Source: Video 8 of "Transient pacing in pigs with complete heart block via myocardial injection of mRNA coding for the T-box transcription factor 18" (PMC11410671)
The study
The authors inject synthetic mRNA coding for the transcription factor TBX18 directly into heart muscle, without transfection reagent, and test what it does to the heart's electrical activity. GFP mRNA is the control.

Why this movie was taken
It is one of four optical mapping movies of rat hearts (GFP or TBX18 mRNA, each in sinus rhythm or after ablation of the atrioventricular node). This one is TBX18 mRNA in sinus rhythm, as labelled in the frames. A healthy rat was injected in the left ventricular free wall; 3 days later the heart was removed, perfused (Langendorff) and loaded with the voltage dye Di-4-ANEPPS. Single panel, red on black; the colour scale is not explained, but the signal comes from the voltage dye. The grey circle marks the injection site. A white star seen in the last frame is an added mark and is not explained. The printed clock runs from 0.00 ms to roughly 370 ms (last digits overlap). No scale bar.

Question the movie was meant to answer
In sinus rhythm, where on the imaged surface does electrical activity start, and how does it spread relative to the injection site?

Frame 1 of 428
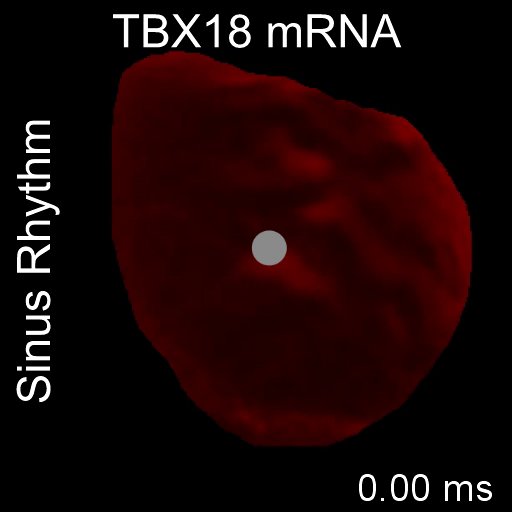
The ventricles of an isolated, perfused rat heart are being watched as a sheet of coupled muscle cells. Normally the sinus node fires first, the impulse is delayed in the atrioventricular node, and the His-Purkinje network carries it to the inner ventricular wall. Sodium current and gap junctions then pass it from myocyte to myocyte until it breaks through at the outer surface, often at several places almost at once. Working ventricular myocytes hold a stable resting potential and do not normally start beats. In other work, TBX18, which helps build the embryonic sinus node, gave such cells pacemaker-like automaticity. Here the conduction path is intact, so the test is whether the injected site starts activation itself or is captured by the faster sinus-driven wave.

At time zero the ventricle is probably in diastole, its myocytes near rest: the voltage-dye signal is low over nearly the whole surface, with no wavefront. Faint patches beside the injection site, and others toward the likely base and along the margins, are slightly stronger. One frame cannot separate early or residual depolarization there from uneven dye loading or baseline noise, so the patch at the injection site is not yet evidence of pacemaking.

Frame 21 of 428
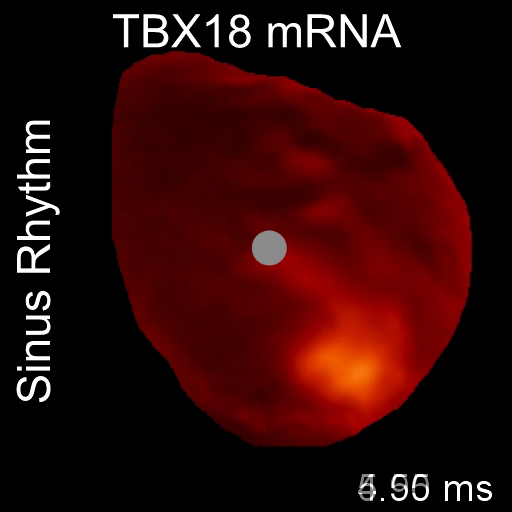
The first ventricular activation on this surface appears well away from the injection site, toward the likely apex. Myocytes there begin to depolarize by about 3.3 ms on the printed clock, and their voltage signal climbs steeply by about 5 ms as sodium channels presumably open en masse. The active patch then widens, with a weaker extension toward the base and the injected region.

An isolated spot that strengthens almost in place before spreading fits an epicardial breakthrough: a Purkinje-driven wave crossing the wall from inside. Its gradual onset may be the dye signal from deeper layers as the wave approaches. A surface view alone cannot exclude an ectopic focus there.

Tissue beside the injection site rises only slightly, as does much of the ventricle, possibly through scattered light or early subsurface depolarization. The faint patch there keeps its original shape, so it was more likely uneven baseline signal than pacemaking. So far the injected site is not leading this beat.

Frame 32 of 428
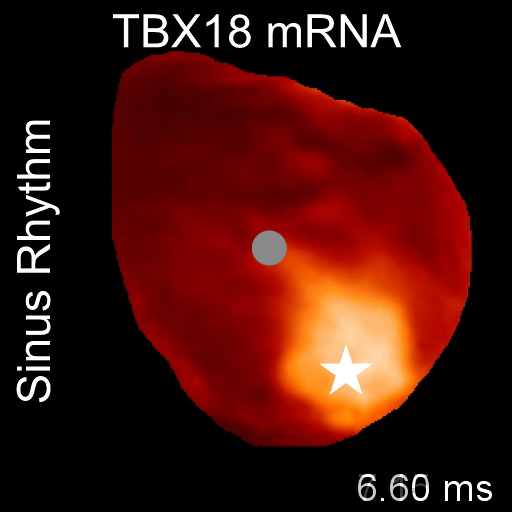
The apical breakthrough is now recruiting the neighbouring myocardium, and the injected site lies downstream of it. Between about 5 and 6.6 ms, myocytes in the early patch continue their upstroke while activation extends mainly toward the base, with less advance sideways and a little toward the apex. The broad basal part of the patch strengthens almost together, which suggests a wave arriving from deeper wall over a wide area as well as cell-to-cell spread along the surface.

A tongue of depolarization strengthens toward the injection site, strongest beside the patch and weakest at the circle. That gradient argues against the injected cells firing first, although the circle hides the tissue beneath it. Faster conduction along the muscle fibres, or a sloping subsurface wavefront, could shape the tongue.

The added star sits on the early patch, so it probably marks the authors' earliest activation site. Most of the remaining ventricle is still not activated.

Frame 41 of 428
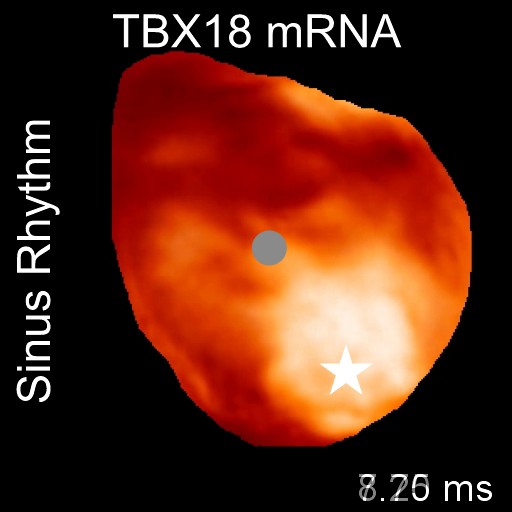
The ventricle is now being activated from several places at once, as expected when the His-Purkinje network delivers the impulse to much of the inner wall within milliseconds. From 6.6 to about 8 ms, the apical patch nears its peak signal and widens, while separate regions begin to depolarize at the basal margin and in the wall beyond the injection site. A weaker area nearer the base follows last. Less depolarized tissue lies between these regions and the apical patch, so they are probably additional breakthroughs or subsurface activation. In other rat hearts, myocyte-to-myocyte conduction covers only about a millimetre in this time, too slow for one surface wave to recruit so much tissue.

The apical wave has reached the edge of the injection site. The region beyond it is stronger at its own centre than beside the circle, so it does not look like a wave radiating from the injected cells. They appear to be captured by the incoming beat, though this does not show whether they could pace without it.

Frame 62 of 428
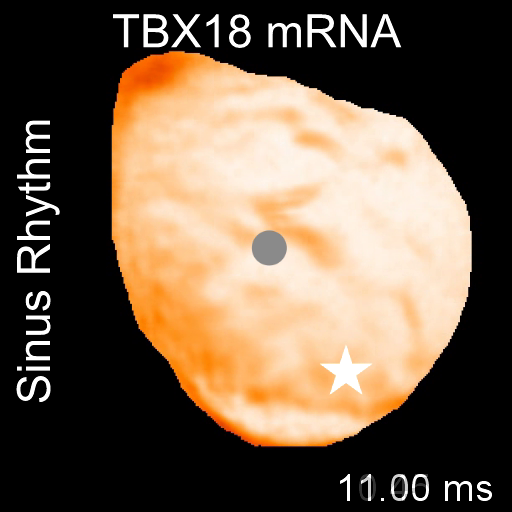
The ventricle completes its activation as the separate depolarizing regions merge into one sheet. From about 8 to 9.4 ms, myocytes around each breakthrough reach high signal. The regions beyond the injection site and nearer the base strengthen around their own centres, supporting several transmural arrivals. The band between the injection site and the base follows by about 10 ms. The far basal corner is last and is still rising at 11 ms, probably because the excitation reaches it late.

Most of this surface is recruited within about 8 ms of the first rise, as expected of a Purkinje-driven beat. The injected region depolarizes with its surroundings, after the apex, with no wave spreading from it. The weaker streaks beside it are fixed in place, so vessels, needle injury or poor dye signal are likelier than slow conduction.

Around the early apical site, the signal has already slipped slightly from its peak. This may be early repolarization by transient outward potassium current, prominent in rat myocytes.

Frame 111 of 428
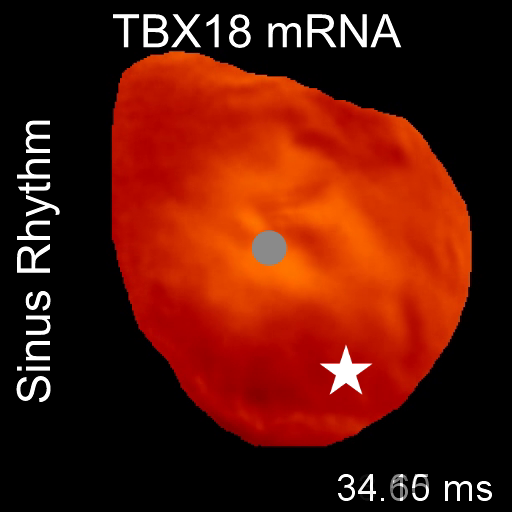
The ventricle has finished activating and its myocytes are now repolarizing. The far basal corner, the last region to be excited, reaches high signal by about 13 ms, while the rest of the surface is already declining. By about 34 ms the signal is well down everywhere. The clock advances in much larger steps after about 15 ms, so the late drop is less abrupt than it looks. A decline this early, with no sustained plateau, fits rat myocytes, in which transient outward and other potassium currents are known to outweigh calcium current soon after the upstroke.

The early-activated apex leads, along with one lateral margin, and a central band around the injection site stays depolarized longest. Activation order alone does not explain this, because the late basal corner has already fallen below the central band. Cells near the injection may have longer action potentials, but a GFP mRNA control heart filmed in sinus rhythm shows a similar zone graded outward from its own injection site, so TBX18 is not needed to explain it. The injection itself, regional differences, baseline signal or contraction are likelier. No new wave leaves the site.

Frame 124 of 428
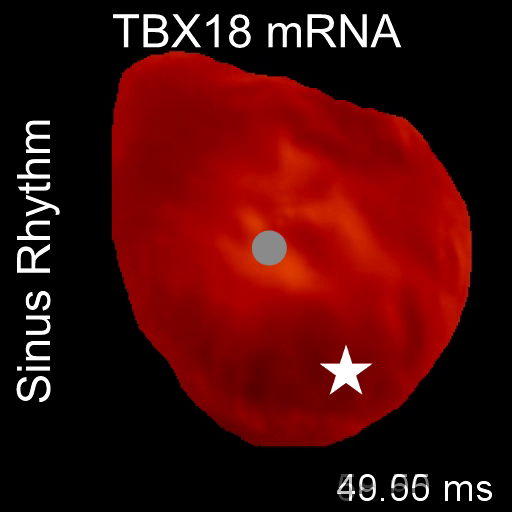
The ventricular myocytes continue to repolarize, and the central region is now catching up with the rest. Between about 34 and 49 ms the voltage signal falls smoothly across the whole surface, with the apex still lowest. The broad band around the injection site shrinks to narrow streaks as its signal drops. This slower decline fits the late phase of the rat action potential, when calcium current fades, sodium-calcium exchange still carries some inward current, and potassium currents, including delayed and inward rectifiers, bring the cells toward rest.

The remaining streaks beside the circle stay in place and seem to resemble the faint patches seen before activation. Part of the apparent late repolarization there is therefore probably uneven baseline signal, which weakens my earlier suggestion of longer action potentials near the injection. Some real delay, or a contraction effect, remains possible. The band fades without sending out a wave, so there is no sign of a second beat from the injected cells.

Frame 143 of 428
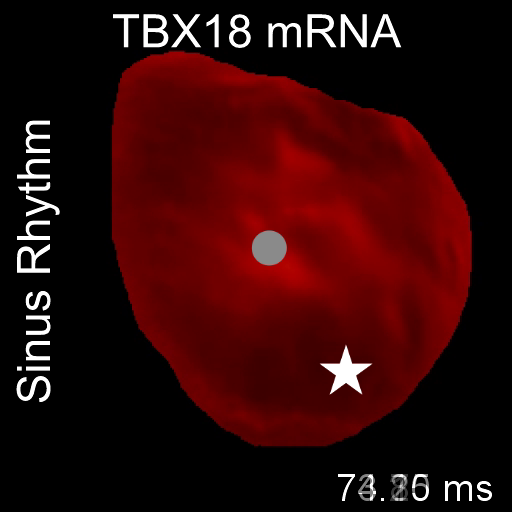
The ventricular myocytes are approaching their resting potential, and the injected region is falling along with the rest. From about 49 to 74 ms the voltage signal declines slowly and smoothly nearly everywhere, with no repolarization front crossing the surface. In rat myocytes this late tail is known to reflect fading sodium-calcium exchange current and the growing influence of inward rectifier potassium current, which draws the cells toward rest. As they become more negative, their sodium channels presumably recover from inactivation, readying the tissue for the next sinus beat.

The apex remains lowest, and the streaks beside the circle remain highest, dimming in place without spreading. They keep the layout they had at time zero, which supports a baseline difference, but their excess over neighbouring tissue shrinks by about a third in this interval. A purely fixed offset would not shrink, so slower local repolarization or wall movement probably adds to it. The surrounding tissue shows no local upturn that would suggest pacemaker depolarization, but a fair test needs the rest of diastole, after repolarization has finished.

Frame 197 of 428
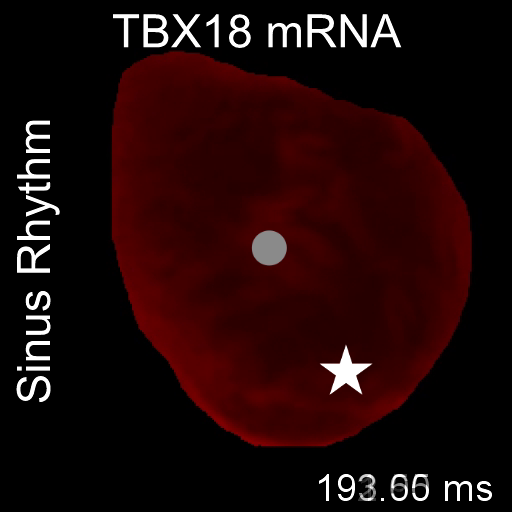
The ventricle finishes repolarizing and enters diastole, and the tissue around the injection site stays electrically quiet. The voltage signal falls until roughly 130 to 150 ms, then levels off, as expected once inward rectifier potassium current holds working myocytes near rest. Rat action potentials are usually shorter than this, so relaxation of the wall may account for part of the long tail.

The streaks beside the circle lose most of their excess signal by about 165 ms, and by 193 ms faint curved streaks are appearing next to them instead. A fixed baseline difference cannot change its layout in this way. A slight shift of the wall under vessels, folds or injured tissue probably can, although slower local repolarization may have contributed to the earlier fading.

From about 150 to 193 ms, no clear ramp or wave develops around the injected cells, so any pacemaker depolarization there is too small or too deep to see. The slight rise along the apical and lateral margin hugs the heart's edge, so it is more likely movement than a new beat.

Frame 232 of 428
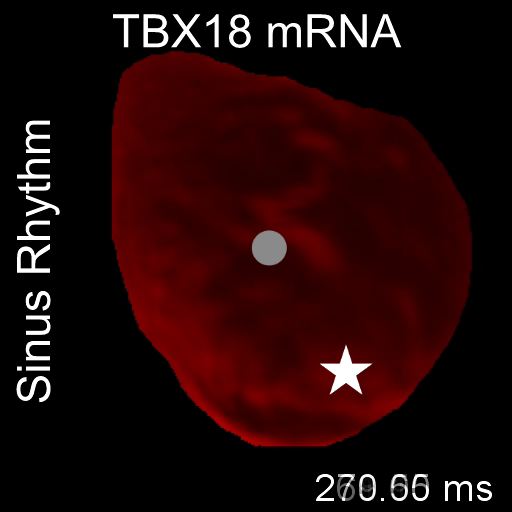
The ventricle is late in diastole, and a slow rise in signal appears beside the injected cells, the behaviour a pacemaker region would be expected to show. From about 206 to 257 ms, curved streaks next to the circle strengthen gradually. The patch on the apical side of the circle that was strong at time zero fades over the same period, however, and while one lateral margin of the heart gains signal the opposite margin loses it. Paired gains and losses of this kind, sharply outlined and without spread, fit a wall shifting slightly under vessels, folds or injured tissue better than diastolic depolarization of TBX18-treated cells, though a small local contribution cannot be excluded. The streaks lie beside the time-zero patches rather than on them, so the wall has not returned to the same baseline before each beat.

At the very end, between about 268 and 270 ms, myocytes around the star gain a little more signal than the rest, while the streaks launch no wave. This frame blends neighbouring time points, so the broad faint rise is probably the start of the next beat mixed in rather than slow depolarization. An interval near 270 ms, about 220 beats per minute, is plausible for an isolated rat heart in sinus rhythm. A steep upstroke there would confirm it.

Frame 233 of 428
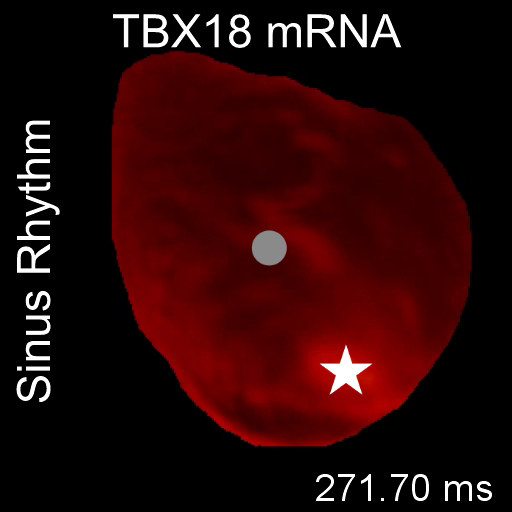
A second beat now reaches the ventricular surface, and it starts at the same apical site as the first, away from the injected cells. Within about 1 to 2 ms, myocytes around the star pass from a faint, broad rise to a steep one, as expected when sodium channels open en masse. This confirms the next beat I suspected at 270 ms. The two upstrokes are about 267 ms apart, roughly 225 beats per minute.

Repeated emergence at one spot fits a stable exit from the His-Purkinje network, although a regular ectopic focus could look the same without an atrial recording or ECG.

The rest of the surface gains only a little signal, probably from scattered light or deeper activation. The streaks beside the circle strengthen slightly, with no wave leaving them. If the injected cells were slowly depolarizing during diastole, they did not reach threshold visibly before this beat arrived.

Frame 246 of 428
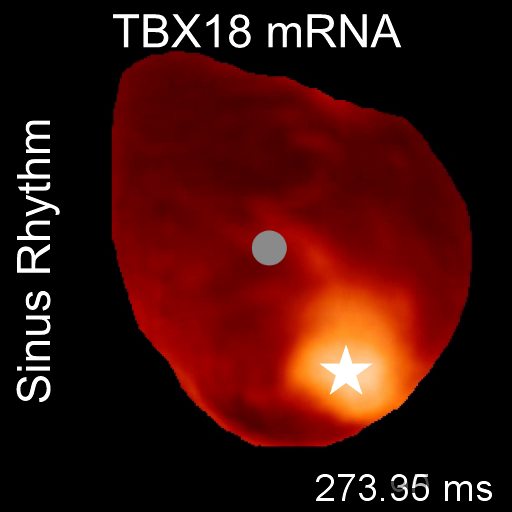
The second beat is recruiting the apical myocardium along nearly the same path as the first, so the conduction route into this wall is stable from beat to beat. Within about 2 ms, myocytes around the star go from early upstroke to high signal, presumably driven by sodium current. Activation reaches a little toward the apical margin, then spreads mainly toward the base, where a broad area strengthens almost together. That again suggests a wave arriving from deeper wall as well as surface spread. The sides advance less, perhaps because of fibre direction.

The tongue toward the injection site also returns, but it now lies over the streak that strengthened in diastole, whereas the first beat's tongue lay over a patch already present at time zero. Part of each tongue is therefore baseline signal rather than fast conduction. The gain in signal during this upstroke still falls about fivefold from near the star to the circle, so the injected cells again appear to lie downstream. No separate wave starts beside the circle, and most other tissue remains unactivated.

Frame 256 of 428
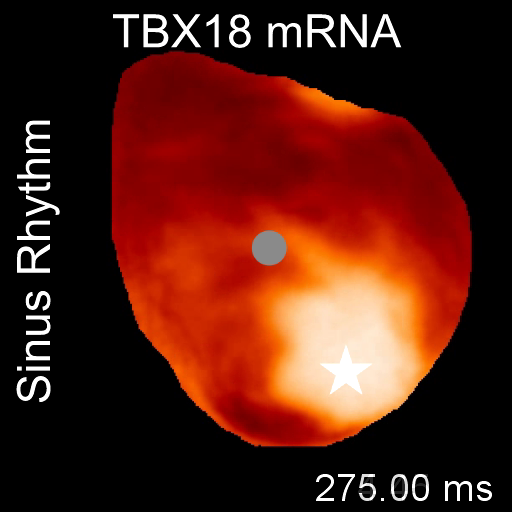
The second beat is now entering the wall at several places, repeating the first beat's pattern, as expected when the same His-Purkinje branches deliver each sinus impulse. Between 273.35 and 275 ms, myocytes around the star approach peak signal and the active area widens, mostly toward the base. A separate region at the basal margin begins to depolarize by about 274.5 ms, followed by a broad, weaker rise in the wall beyond the injection site. Quieter tissue separates the basal region from the apical wave, so it is probably another breakthrough; the broad rise may be activation still deep in the wall.

The tongue strengthens up to the injection site well beyond its pre-beat level, so much of it is real depolarization, despite the baseline overlap. It still weakens toward the circle, and the rise beyond is not centred there. The injected cells again seem to be captured by the incoming beat, although the circle hides the tissue beneath it.

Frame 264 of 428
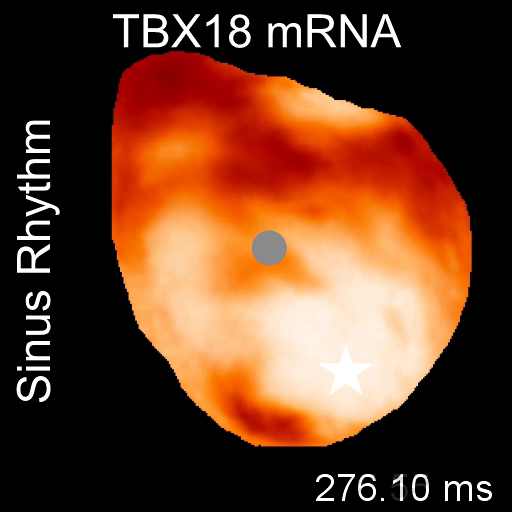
The wall beyond the injection site is now being recruited as a third region, and it fires almost as a unit, the way tissue does when a Purkinje-driven wave reaches the surface from inside. The broad, weak rise there turns steep between 275 and 276.1 ms, supporting my reading that it was activation still deep in the wall. A smaller spot nearer the base also strengthens around its own centre, and the basal-margin region widens inward, repeating the first beat's layout. Myocytes between this third region and the apical wave are filling in as the two merge.

The injected site now lies between these two arrivals. Tissue just beside the circle, on its apical side, looks weaker than both neighbours, but it is not late: measured against its own swing in this beat it is half activated by about 274.5 ms, after the star region (about 273 ms) and before the third region (about 275 ms) and the basal side of the circle (about 275.5 ms). That is the order of a wave arriving from the apex, not of a leading pacemaker, so the low signal there probably reflects local signal quality. The far basal corner and a pocket at the apical margin remain least activated.

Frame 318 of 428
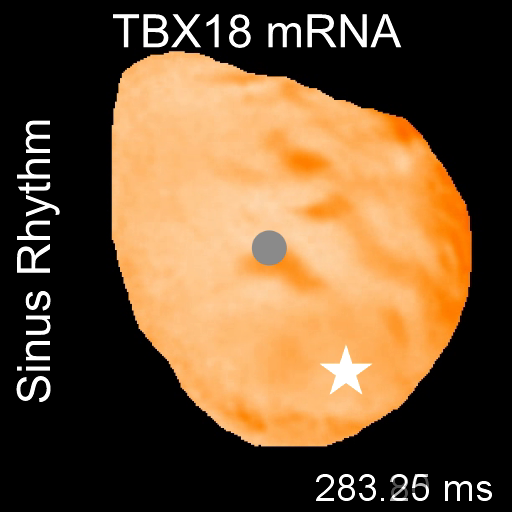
The second beat finishes exciting the ventricle, and the myocytes move straight into early repolarization. Between 276.1 and 277.2 ms the separate regions fuse, and the pocket at the apical margin and most of the band toward the base fill in. The far basal corner is again last, catching up by about 281 ms. Recruiting so much wall in about 1 ms again points to near-simultaneous Purkinje-driven arrivals.

From about 278 ms the signal falls across most of the surface, already lower around the star while the corner is still rising. This early decline, also seen in the first beat, fits inactivating sodium current and activating transient outward potassium current.

The streak beside the circle stays weak after its neighbours peak, as do similar streaks farther toward the base. This same tissue was relatively strong at time zero and at the first peak, while streaks that were weak at the first peak are now strong. Neither late activation nor permanently poor signal fits that reversal; the baseline has changed between beats, probably because the wall shifted slightly under vessels, folds or injured tissue. No wave leaves the injected site.

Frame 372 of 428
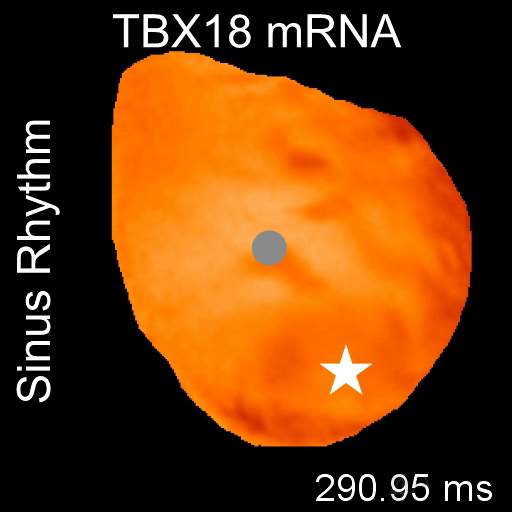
The ventricle is repolarizing rapidly, with cells around the injected region again lagging. Between about 283 and 291 ms the voltage signal falls steadily everywhere and is lowest along the apical and lateral margins and around the star, while a broad central band beside the circle stays highest. This fits transient outward and other potassium currents outweighing calcium current in rat myocytes, with no sustained plateau.

The far basal corner, excited last, already sits below the central band, as in the first beat, so activation order alone cannot set this pattern. The repeat shows that a central lag is a regular feature of this preparation, but a GFP mRNA control heart has it too, so TBX18 need not be the cause. The injection itself, normal regional differences and contraction remain possible.

The streak beside the circle falls less than its neighbours, so its contrast shrinks. Because it was relatively strong in the first beat and weak in this one, a shifted baseline explains it better than cells with a small voltage swing. No wave leaves the site.

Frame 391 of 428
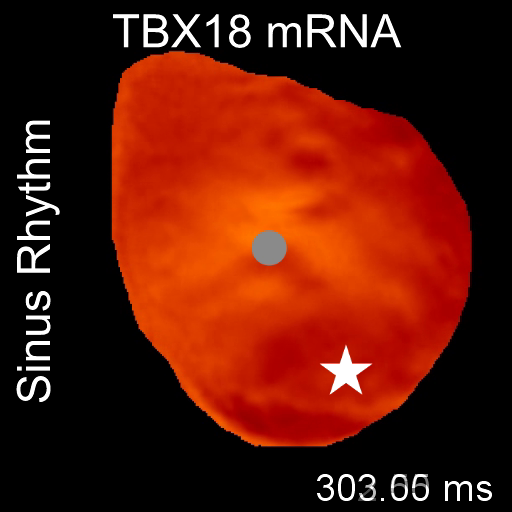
The ventricle keeps repolarizing smoothly, and the tissue around the injected region is still the last to do so. Between about 291 and 304 ms the voltage signal falls across the whole surface. The clock takes larger steps after about 293 ms, so the faster-looking drop does not show that a new current has switched on. About 30 ms after the upstroke, calcium current is known to be fading in rat myocytes while potassium currents dominate.

The myocytes around the star and along one lateral margin lead, and the low patch roughly covers the area excited first, so early activation probably contributes there. The late-excited basal corner is also low, while the central band shrinks toward the circle, as at a similar stage of the first beat. The contrast between apex and centre is therefore reproducible, but the lateral margins are not: the one that leads now was the slower one in the first beat. That swap points to wall movement at the edges rather than stable differences in action potential. For the centre, injury, normal regional differences and contraction remain unresolved.

The weak streak beside the circle now differs less from its neighbours, as a baseline difference between beats would appear once the overall signal falls. The band fades without launching a wave.

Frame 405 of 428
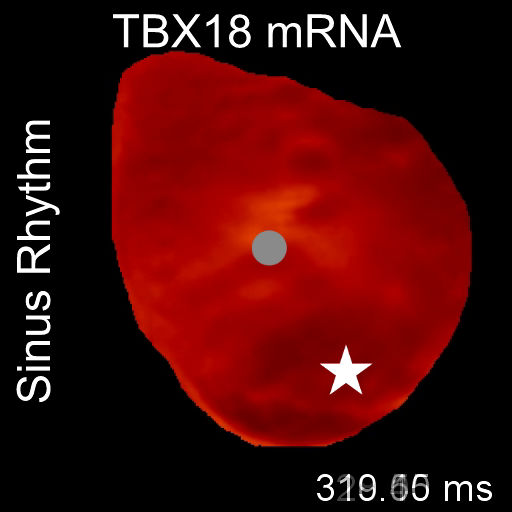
The ventricular myocytes pass from the steeper part of repolarization into its slow tail, again without a new excitation from the injected region. The voltage signal falls everywhere between about 304 and 320 ms, with most of the drop before about 312 ms. That slowing fits cells nearing rest, where the driving force for potassium efflux shrinks and sodium-calcium exchange is known to add a little inward current in rat myocytes.

The tissue around the star, the lateral margin and the apical edge are lowest, while the central band contracts to narrow streaks on the basal side of the circle and a small patch on its apical side. The band occupies the same general area as in the first beat at about 49 ms, but its fine streaks do not: the tissue hugging the apical side of the circle was brightest then and is weak now. These sharp features therefore probably reflect a baseline that shifts with wall position, not fixed properties of the cells. The broader band that faded first is a better candidate for truly slower repolarization, but its cause, whether injury, normal variation or contraction, remains unresolved.

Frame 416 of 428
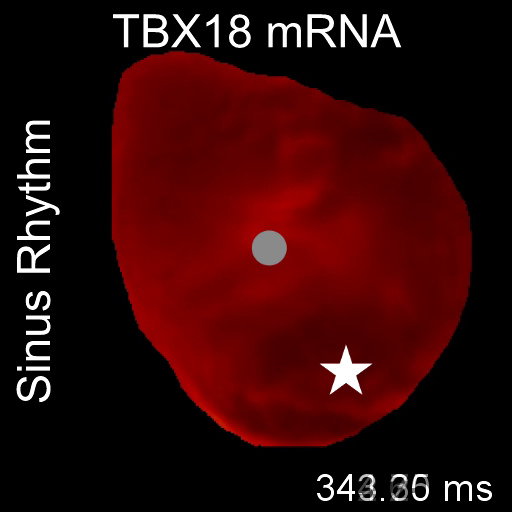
The ventricular myocytes continue down the slow tail of repolarization, and those around the injected region are catching up with the rest. Between about 320 and 343 ms, roughly 50 to 70 ms after this beat's upstroke, the voltage signal falls gradually everywhere, with no repolarization front. This fits inward rectifier potassium current drawing the cells toward rest as sodium-calcium exchange current, known to sustain the late rat action potential, fades with cytosolic calcium.

The tissue around the star is no longer uniquely low, because the basal and lateral wall has now fallen close to it. Beside the circle, the small apical-side patch blends into its surroundings first, while the basal-side streaks dim in place to one weak band. A purely fixed baseline offset should not shrink this way, so slower local repolarization or wall movement probably contributes; contraction typically outlasts the voltage peak, making movement plausible now. No local upturn or wave appears beside the injected cells.

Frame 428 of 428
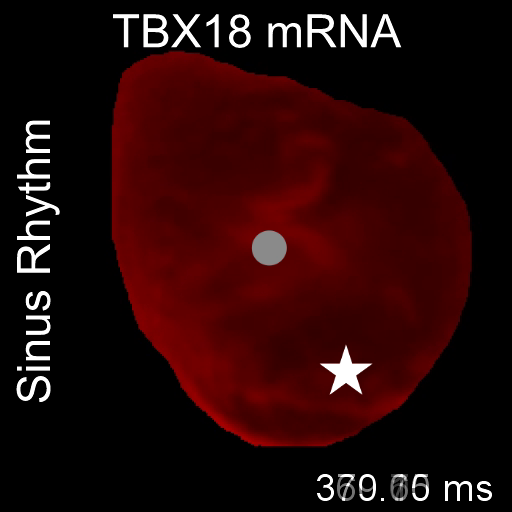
The ventricular myocytes settle toward rest after the second beat, and the injected region again goes quiet without exciting its neighbours. From about 343 to 370 ms, roughly 75 to 100 ms after the upstroke, the voltage signal falls slowly and evenly, with no repolarization front. This is late for a rat action potential, so relaxation of the wall probably adds to the decline.

The broad glow around the circle fades and exposes narrow curved streaks beside it and toward the base, resembling those seen in late diastole. Their return in the same places favours vessels, folds or injury over local pacemaking. The fading glow could still include slower repolarization.

Both recorded beats therefore began on this surface near the star, and the injected site was activated afterward. That fits sinus-driven capture through the His-Purkinje system. It does not show that TBX18-treated cells cannot pace: a faster sinus rhythm would mask them, which is why removing atrioventricular conduction is the needed test.

